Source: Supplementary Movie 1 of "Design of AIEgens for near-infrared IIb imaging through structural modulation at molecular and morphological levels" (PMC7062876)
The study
The authors make organic fluorescent dyes that emit at long near-infrared wavelengths, pack them into nanoparticles about 60 nm across, and test them for imaging blood vessels and the intestinal tract in live rodents.

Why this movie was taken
It is part of the bowel imaging tests. Nude mice were given 2TT-oC26B nanoparticles into the stomach (300 µL, 1 mg/mL in the matching figure) and anaesthetised with pentobarbital for imaging. The animal is lit with a 793 nm laser and filmed with an InGaAs camera in the NIR-IIb window (1500 nm long-pass filter). Grey-white signal is nanoparticle fluorescence in the intestine; the dashed white line appears to be a drawn body outline. Single panel. The species is taken as mouse from the text and the scale bar. The gut segment, time after gavage, exposure and frame interval are not stated for this movie. Scale bar 2 cm.

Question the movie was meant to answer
Can intestinal activity be followed in real time through the intact body, and how does the fluorescent signal behave over the recording?

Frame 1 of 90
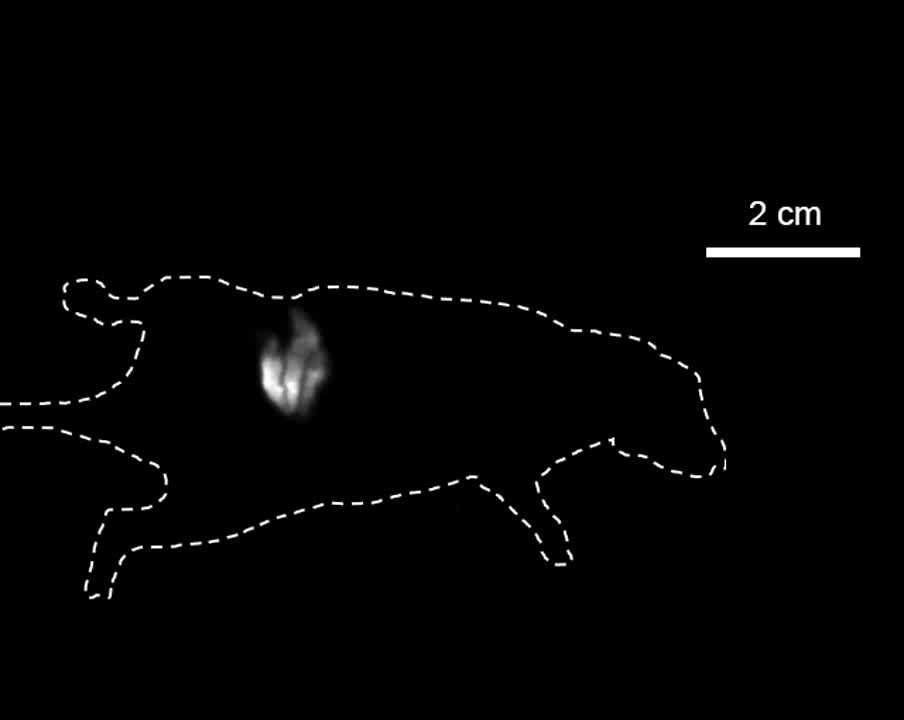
The mouse's gut is a muscular tube carrying a swallowed suspension of 2TT-oC26B nanoparticles, so the fluorescence reports luminal contents rather than the gut wall. In the mammalian intestine, interstitial cells of Cajal pace slow electrical waves through the smooth muscle, and enteric neurons coordinate its circular and longitudinal layers. Squeezing and relaxing segments mix the contents, while peristaltic contractions carry them toward the anus. The recording asks whether this activity can be followed through intact skin and abdominal wall, under anaesthesia, which roughly halves the segmentation rate in mice (PMC7966380; about 0.38 against 0.77 Hz).

At the start, the labelled contents occupy one compact region of the rear half of the trunk, roughly 1.4 by 0.9 cm, with no detectable signal farther forward where the stomach should lie. The dose visible here has therefore probably left the stomach, although deep or dilute dye could go undetected. Several elongated strips, each roughly 1.5–3 mm wide and separated by darker clefts, fit neighbouring loops of filled small intestine; folds of the caecum are an alternative. The outline shows a hind limb on each side of the tail but only one forelimb, so the hindquarters are probably rolled toward the camera; "belly-side" and "dorsal" here mean toward and away from the forelimb side of the outline. The strips toward the tail and belly are brightest, suggesting more dye there or gut lying closer to the skin. A single frame cannot show whether any segment is contracting.

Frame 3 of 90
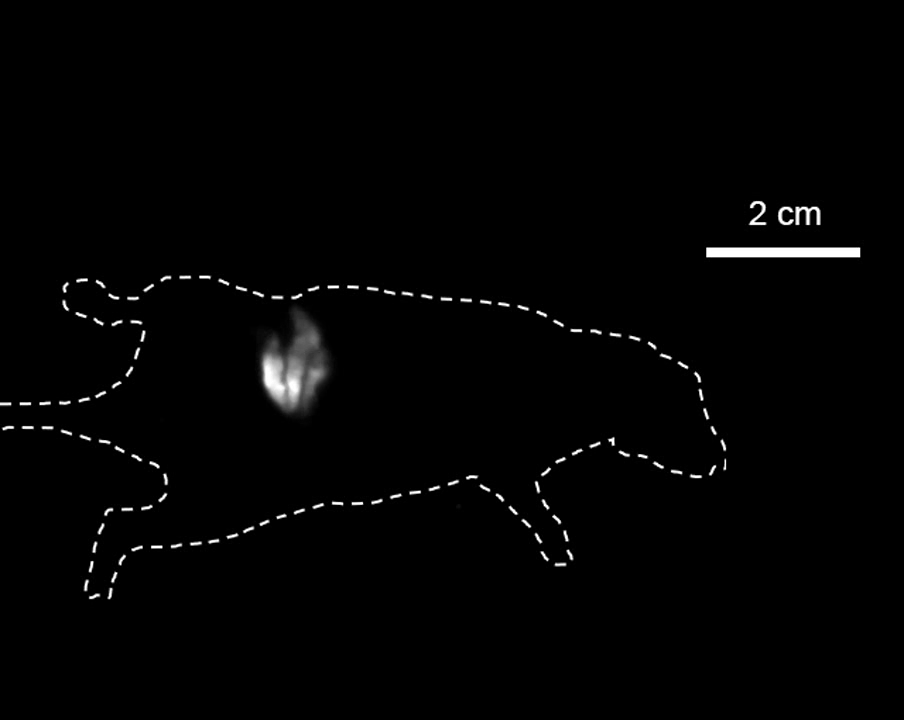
The loops hold their contents but move together, so the first change is mainly a passive shift of the gut. The cluster, dorsal tip included, sits slightly toward the tail at frame 2 and then slides headward by about 0.1–0.2 mm, while the three main strips keep their order and the clefts between them. No labelled material appears in a new segment toward the stomach or the anus.

The head-side loop brightens and then dims with this movement, most clearly in its belly-side half, and the middle loop ends with a short bright stretch near its belly end. Loops pressed toward the skin and released, by the diaphragm or abdominal wall, would emit more and then less in this way. A weak ring of circular-muscle contraction could also push fluid a millimetre or so along one lumen, as in mixing movements, but it would not shift all the loops at once. The blockier first frame exaggerates the contrast. Without a contraction that travels along a loop or repeats at one site, peristalsis is not yet shown.

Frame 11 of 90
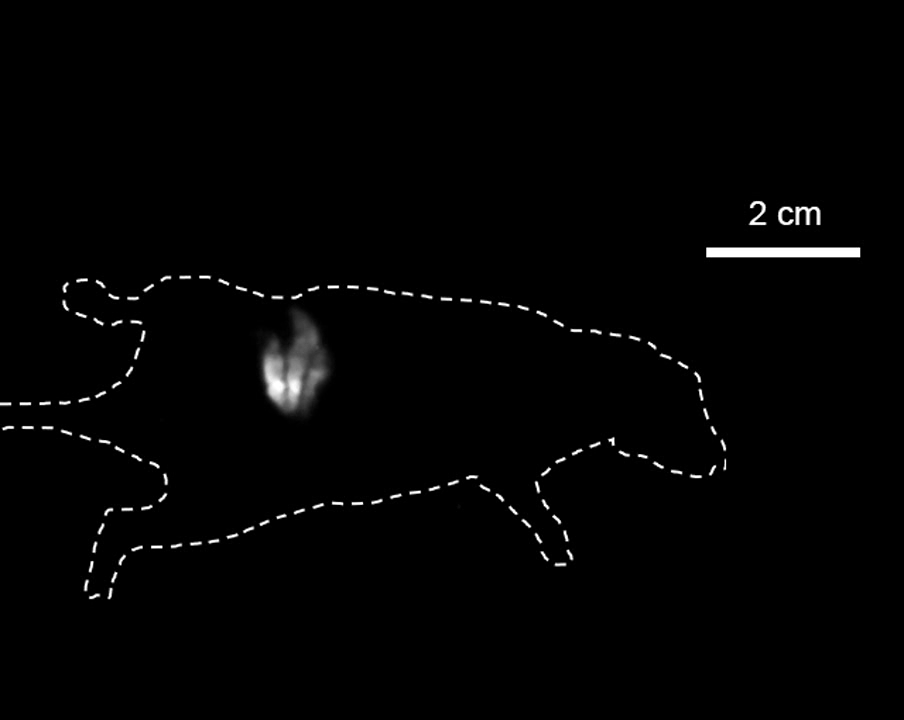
The loop nearest the tail is now probably contracting, the best candidate so far for real gut motility. The tail-side edge of its middle stretch dims by nearly a fifth, most sharply around frame 9, while a shallow notch about 0.1 mm deep forms in its outer edge. Just belly-side and inward of it, by about 1 mm, a rounded pocket becomes the brightest part. Circular smooth muscle tightening around the lumen would thin the suspension in the narrowed stretch and press it into a relaxed neighbour. The receiving side is not shown, however: the pocket stands out because the stretch beside it dims, and its own signal, already near the display's ceiling, hardly changes.

All the loops also swing together, headward by about 0.2 mm until frame 7 and back by frame 9, and the head-side loop dims and rebrightens with the swing. That part looks passive, as breathing or abdominal-wall pressure would produce. The notch and the dimming beside it outlast the swing and belong to one loop, which fits muscle activity better, although a slow twist or depth change of this loop remains possible. No dye enters a new segment, so this looks more like mixing (segmentation) than propulsion. Whether the notch relaxes or travels along the loop will help separate the two.

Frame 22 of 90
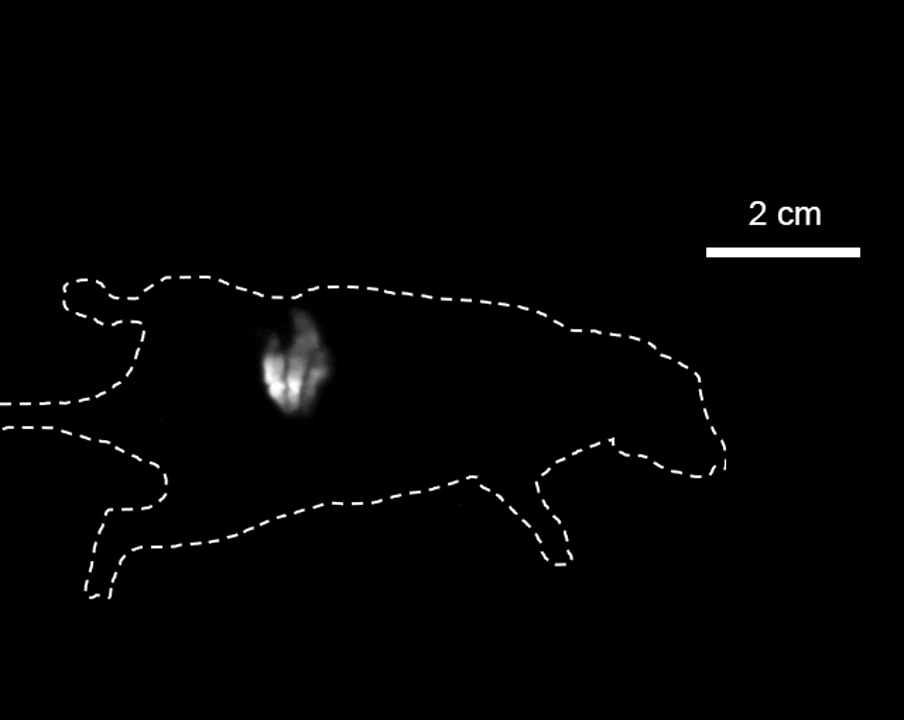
The tail-side loop now looks divided into short filled pockets, as expected if its circular muscle is tightening at more than one site. The notch stays within about half a millimetre of where it formed and deepens to roughly 0.2 mm by about frame 20, leaving the bright belly-side pocket more sharply set off. Dorsal to it, the previously dimmed stretch recovers about half of its lost signal, while the faint neck beyond that fades by nearly a fifth, leaving a crisp step where the filled stretch begins.

Suspension pressed out of the dorsal neck into a relaxed stretch, held back by the notch, would explain this. Meanwhile the whole cluster swings headward and back by about 0.2–0.3 mm twice, turning at frames 13, 17 and 20, and the head-side loop brightens each time the gut comes tailward. The notch persists through both swings, so a single breath or shift of the gut does not explain it, and it does not sweep along the loop as a peristaltic wave would. It has not relaxed clearly either, so a slow rotation, a fixed bend or two overlapping loops could still produce it. The middle loop keeps its bright belly-side stretch, and no dye enters a new segment, so net transport remains undetectable.

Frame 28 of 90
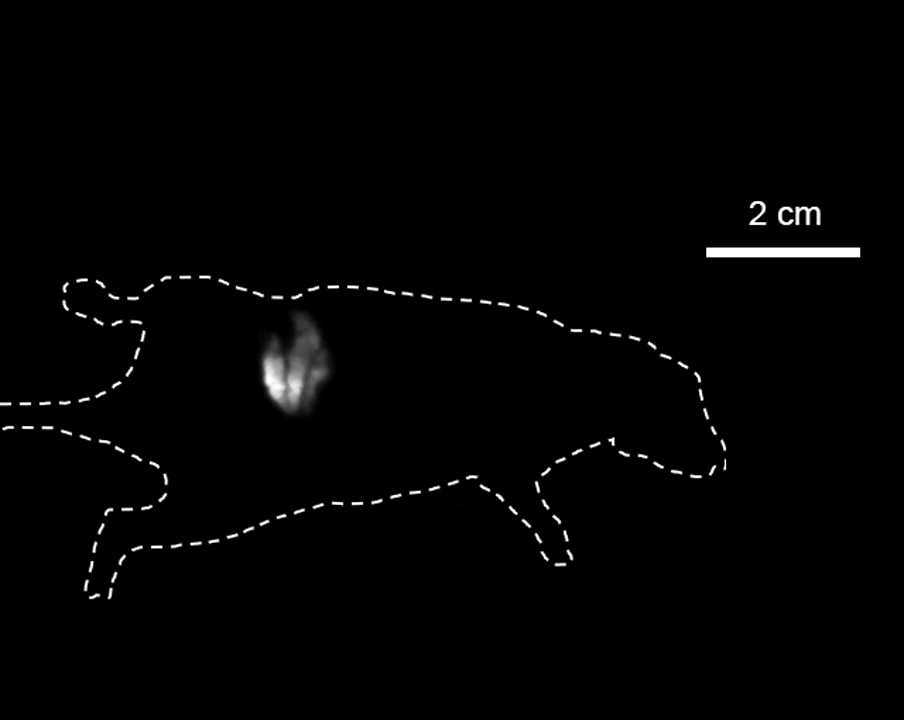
The tail-side loop now appears to be relaxing where it had been narrowed. Its notch loses about a third of its depth, and the rounded belly-side pocket loses its sharp border and merges with the filled stretch dorsal to it, leaving one nearly continuous column of suspension. Relaxing circular muscle would widen the lumen and let the separated contents rejoin. A notch that forms, holds and then fades in place weakens the fixed-bend explanation and fits a local mixing contraction better than a travelling peristaltic wave. One cycle, however, does not establish a rhythm.

The gut as a whole completes another swing, reaching its tailward limit at frame 23 and returning headward by about 0.2–0.3 mm. These limits now fall at frames 2, 9–10, 17 and 23, so the shared movement recurs every six to eight frames, regularly enough to suggest breathing, though the frame interval is unknown. The middle and head-side loops brighten at the tailward limit and then dim with the return, which is better read as a change of depth than as dye spreading along their lumens. The notch outlasts more than one such swing, so breathing alone does not make it; a slower rotation could. No new segment fills, so net transport is still undetectable.

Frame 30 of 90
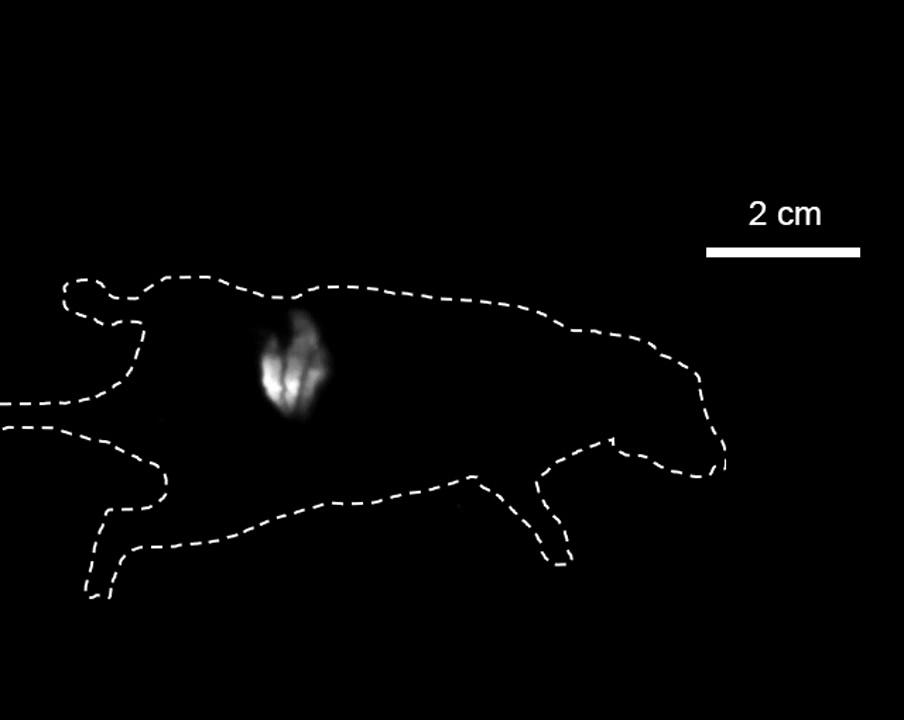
The loops shift together again, which fits passive movement of the gut better than independent contractions. The whole cluster, including its dorsal tip, slides about 0.2–0.3 mm toward the tail over two frame steps, and its belly end extends slightly. The turn comes seven frames after the last one at frame 23, in step with the earlier swings. Breathing, or abdominal-wall tension that varies with it, could press the loops toward the skin, leaving less tissue to absorb and scatter the emission.

The head-side loop gains most, by about a third, and the middle loop's belly-side stretch by about an eighth, so their earlier dimming was probably a change of depth or angle rather than dye spreading along the lumen. The cleft between them is sharper too, as it was in earlier tailward swings. The tail-side loop hardly changes in brightness, although it moves with the others. It remains one continuous column, and its notch is now barely detectable, consistent with relaxation, though tilt could also smooth that edge. No new segment fills.

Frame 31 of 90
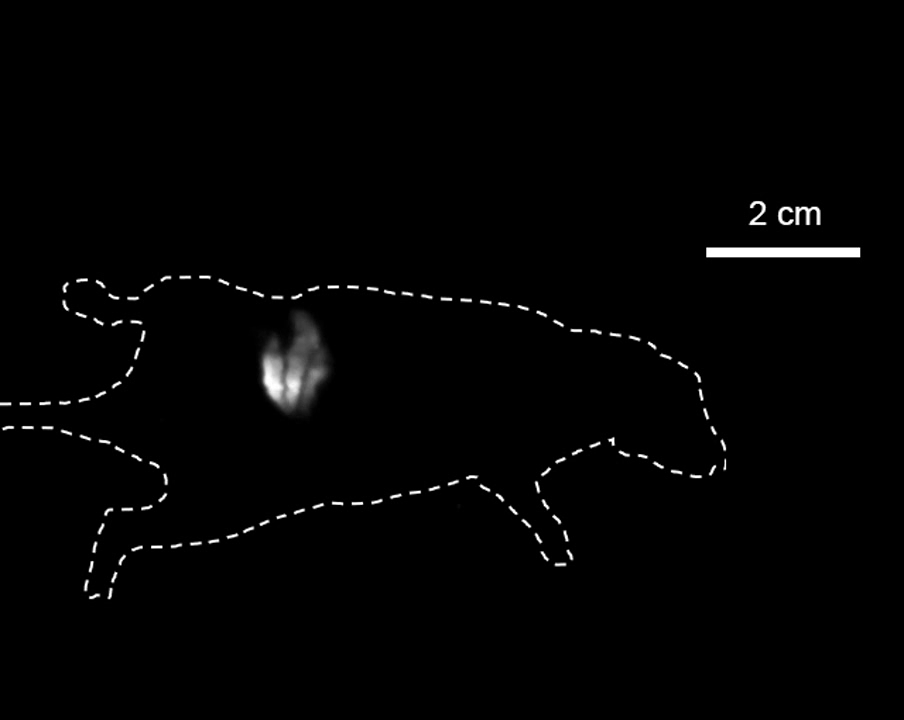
The loops recoil, which strengthens the case that the preceding shift was passive movement of the gut. The whole cluster, dorsal tip included, slides back toward the head by roughly 0.1 mm in one frame step, its belly end draws in slightly, and the middle and head-side loops lose about half of the brightness they had just gained. This is the start of the return leg of a swing that has now reached its tailward limit at frames 2, 9–10, 17, 23 and 30. Such even spacing, with all three loops moving at once, fits breathing well, with the diaphragm or abdominal wall pressing the gut toward the skin and then releasing it. Without the frame interval, the rate cannot be checked against breathing.

The head-side loop's brief gain was therefore probably not refilling, since its dye fades in place without appearing farther along the lumen. The tail-side loop stays bright and continuous with no return of its notch, so its relaxation outlasts this movement and remains the better candidate for muscle activity. No new segment fills.

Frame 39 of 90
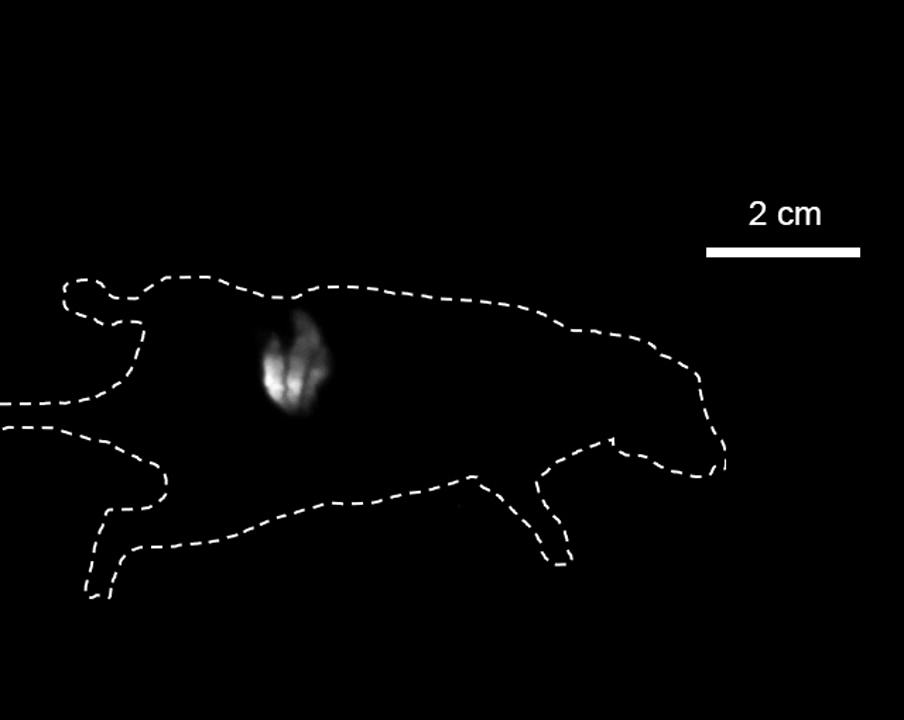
The gut goes through one more full passive swing while each loop keeps its contents. The loops and the dorsal tip move headward until about frame 33, slide tailward by about 0.2–0.3 mm to a limit at frames 36–37, and return headward by frame 39, so they finish only slightly headward of where they began. The middle and head-side loops brighten at the tailward limit and fade again afterwards. The spacing from the last limit, again about seven frames, fits breathing.

The tail-side loop stays the steadiest, losing only a few per cent of its signal, with no matching gain farther along its lumen. Its notch has not returned, and its filled stretch stays joined to the belly-side end. Its circular muscle has therefore probably stayed relaxed at that site, and a second contraction that would suggest a rhythm of its own is still missing. The middle loop keeps its bright belly-side stretch, and no new segment fills, so neither renewed mixing nor propulsion is evident here.

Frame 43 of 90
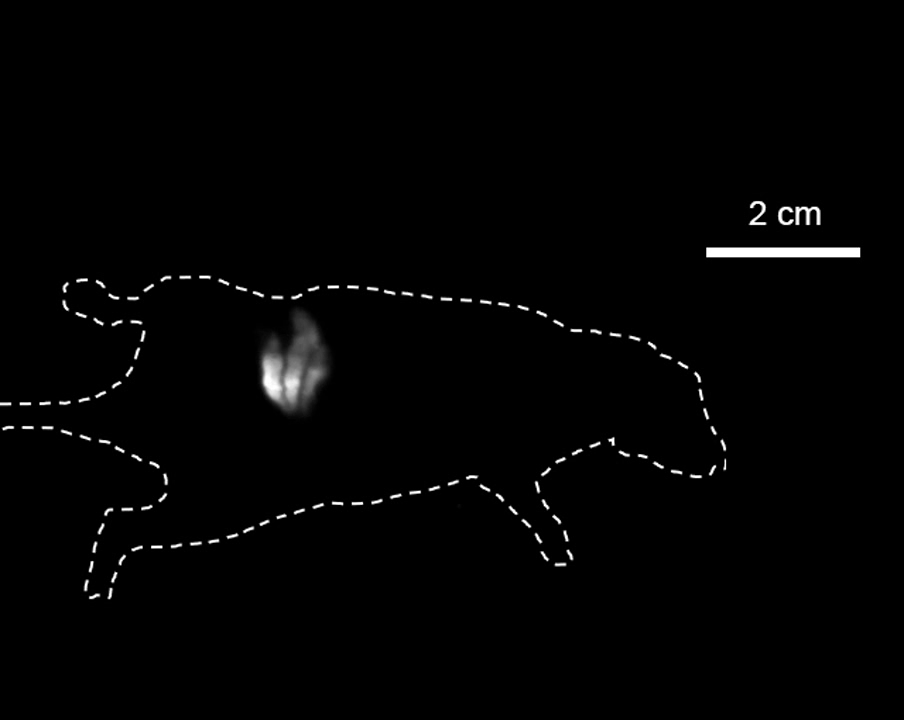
The gut slides back toward the tail by roughly 0.2–0.3 mm, the next tailward leg of its regular swing, and the loops keep their order, so most of this change is passive. It arrives six to seven frames after the limit at frames 36–37. The head-side loop brightens by about a quarter and the middle loop by a few per cent, while the tail-side loop keeps nearly the same brightness. This again fits breathing or abdominal-wall pressure bringing the loops closer to the skin, with the head-side loop changing depth or angle most.

The contents of the middle loop look concentrated in a slightly more compact bright stretch, and its cleft with the head-side loop opens. Mild tightening of circular muscle in the middle loop could gather suspension this way, but a small rotation of the loops could also separate them and brighten the head-side one. The tail-side loop remains a continuous column without a deep notch, so its contraction has not visibly repeated. No new segment fills, and propulsion remains undetected.

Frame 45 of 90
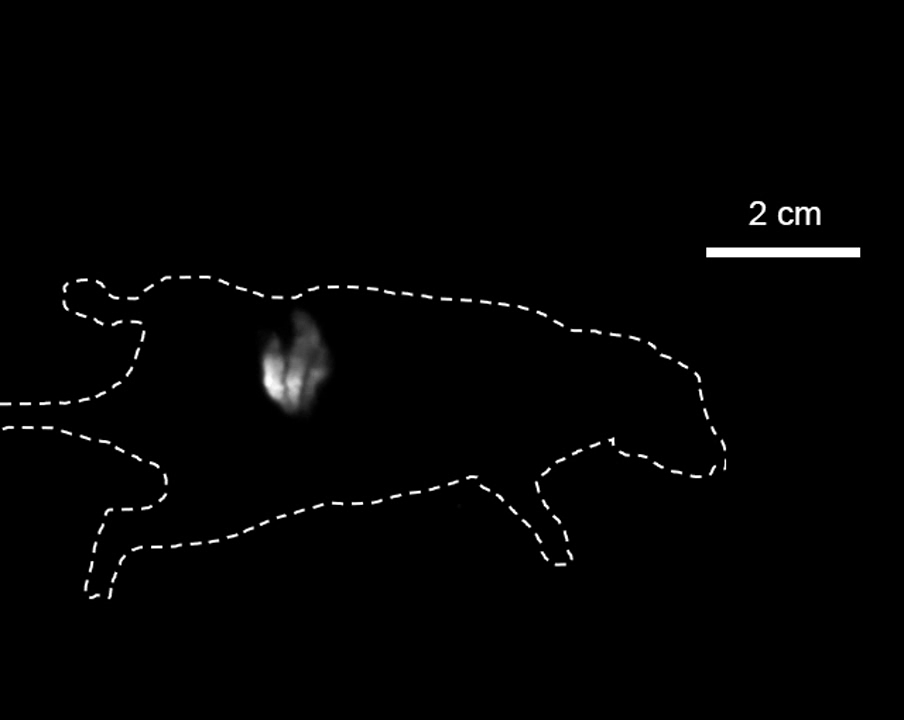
The gut loops recoil again, on the return leg of another out-and-back movement that looks passive. The three loops and the dorsal tip move together toward the head by about 0.1–0.2 mm, the belly end draws in slightly, and the middle and head-side loops dim within two frame steps. The tailward limits now fall at frames 2, 9–10, 17, 23, 30, 36–37 and 43, six to eight frames apart. That regularity, and the fact that the loops move at the same moment, fits breathing far better than loops contracting on their own; the rate itself still cannot be read without the frame interval.

The middle loop's compact bright stretch softens, and the belly-side half of the head-side loop fades without dye appearing farther along either lumen. The tightening I suggested for the middle loop at frame 43 is therefore less likely, since a change of depth or angle explains both its appearance and its reversal. The tail-side loop keeps its continuous column with no deep notch, so its contraction has not clearly repeated, and no new segment fills.

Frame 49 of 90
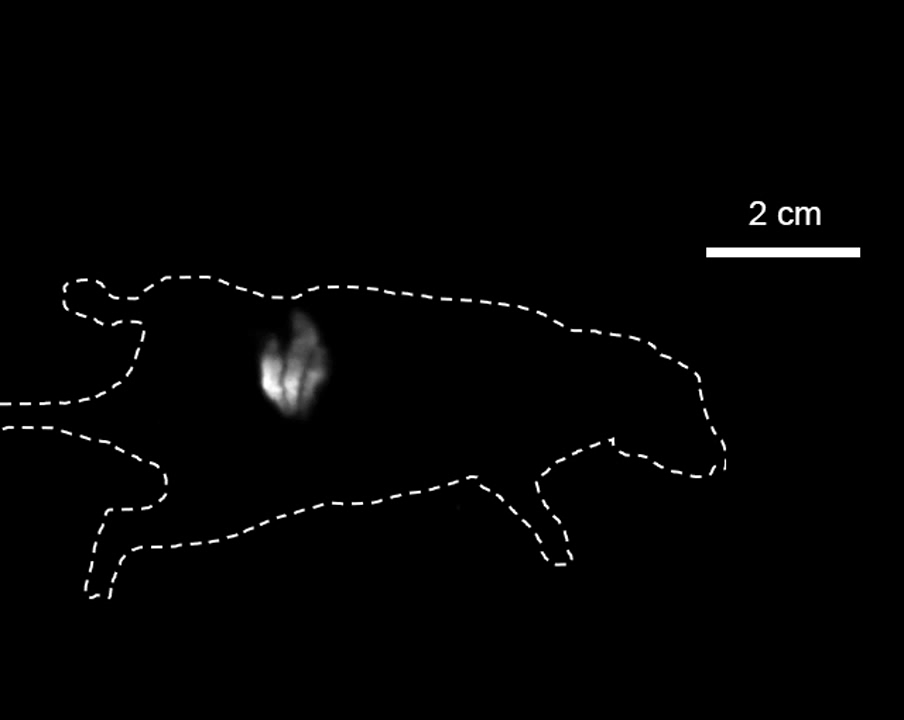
The gut loops are probably being pressed toward the skin again, on the next tailward leg of their regular swing. After little change at first, the cluster slides tailward by roughly 0.2–0.3 mm, mostly in the last step, with the dorsal tip following and the belly end extending slightly. It comes six frames after the limit at frame 43, in line with the earlier spacing of six to eight. The even timing supports breathing, though only a known frame interval could confirm it.

The head-side loop gains most: its belly-side half brightens and can be followed farther toward the belly, and its cleft with the middle loop sharpens. Refilling could do this, but the same gain has reversed at every earlier recoil, so a change of depth or angle is more likely. If it outlasts the next recoil, filling would become more plausible. The tail-side loop stays continuous without a deep notch, and no new segment fills, so neither renewed contraction nor propulsion is evident.

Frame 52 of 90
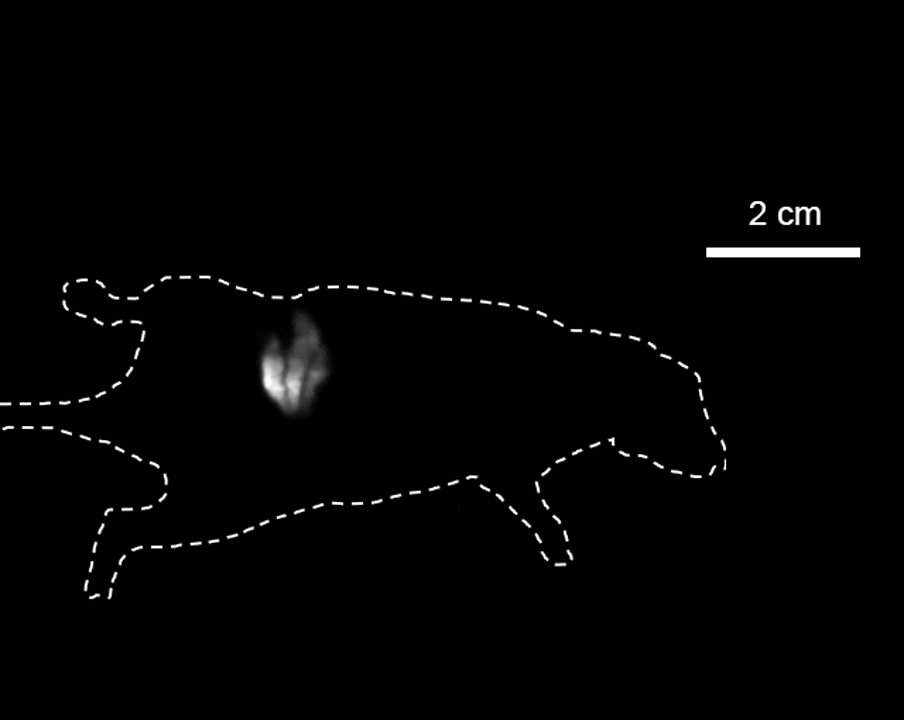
The gut loops recoil once more: after a tailward limit at frame 50, the cluster and its dorsal tip slide headward by roughly 0.2–0.3 mm, spread over the last two frame steps. The timing keeps to the regular swing, so release by the diaphragm or abdominal wall remains the best explanation, though breathing cannot be confirmed without the frame interval.

The head-side loop settles the question raised at frame 49. The gain in its belly-side half fades again, with no dye appearing farther along the lumen, so filling is now unlikely. The fading accompanies the recoil step for step, as expected if the loop sinks or turns while it slides, and needs no separate squeeze.

The middle loop's bright stretch dims modestly, and the tail-side loop hardly at all. The tail-side loop's contents look slightly more mottled near its belly end, but no deep notch or separated pocket forms, so a second contraction is not evident. No new segment fills.

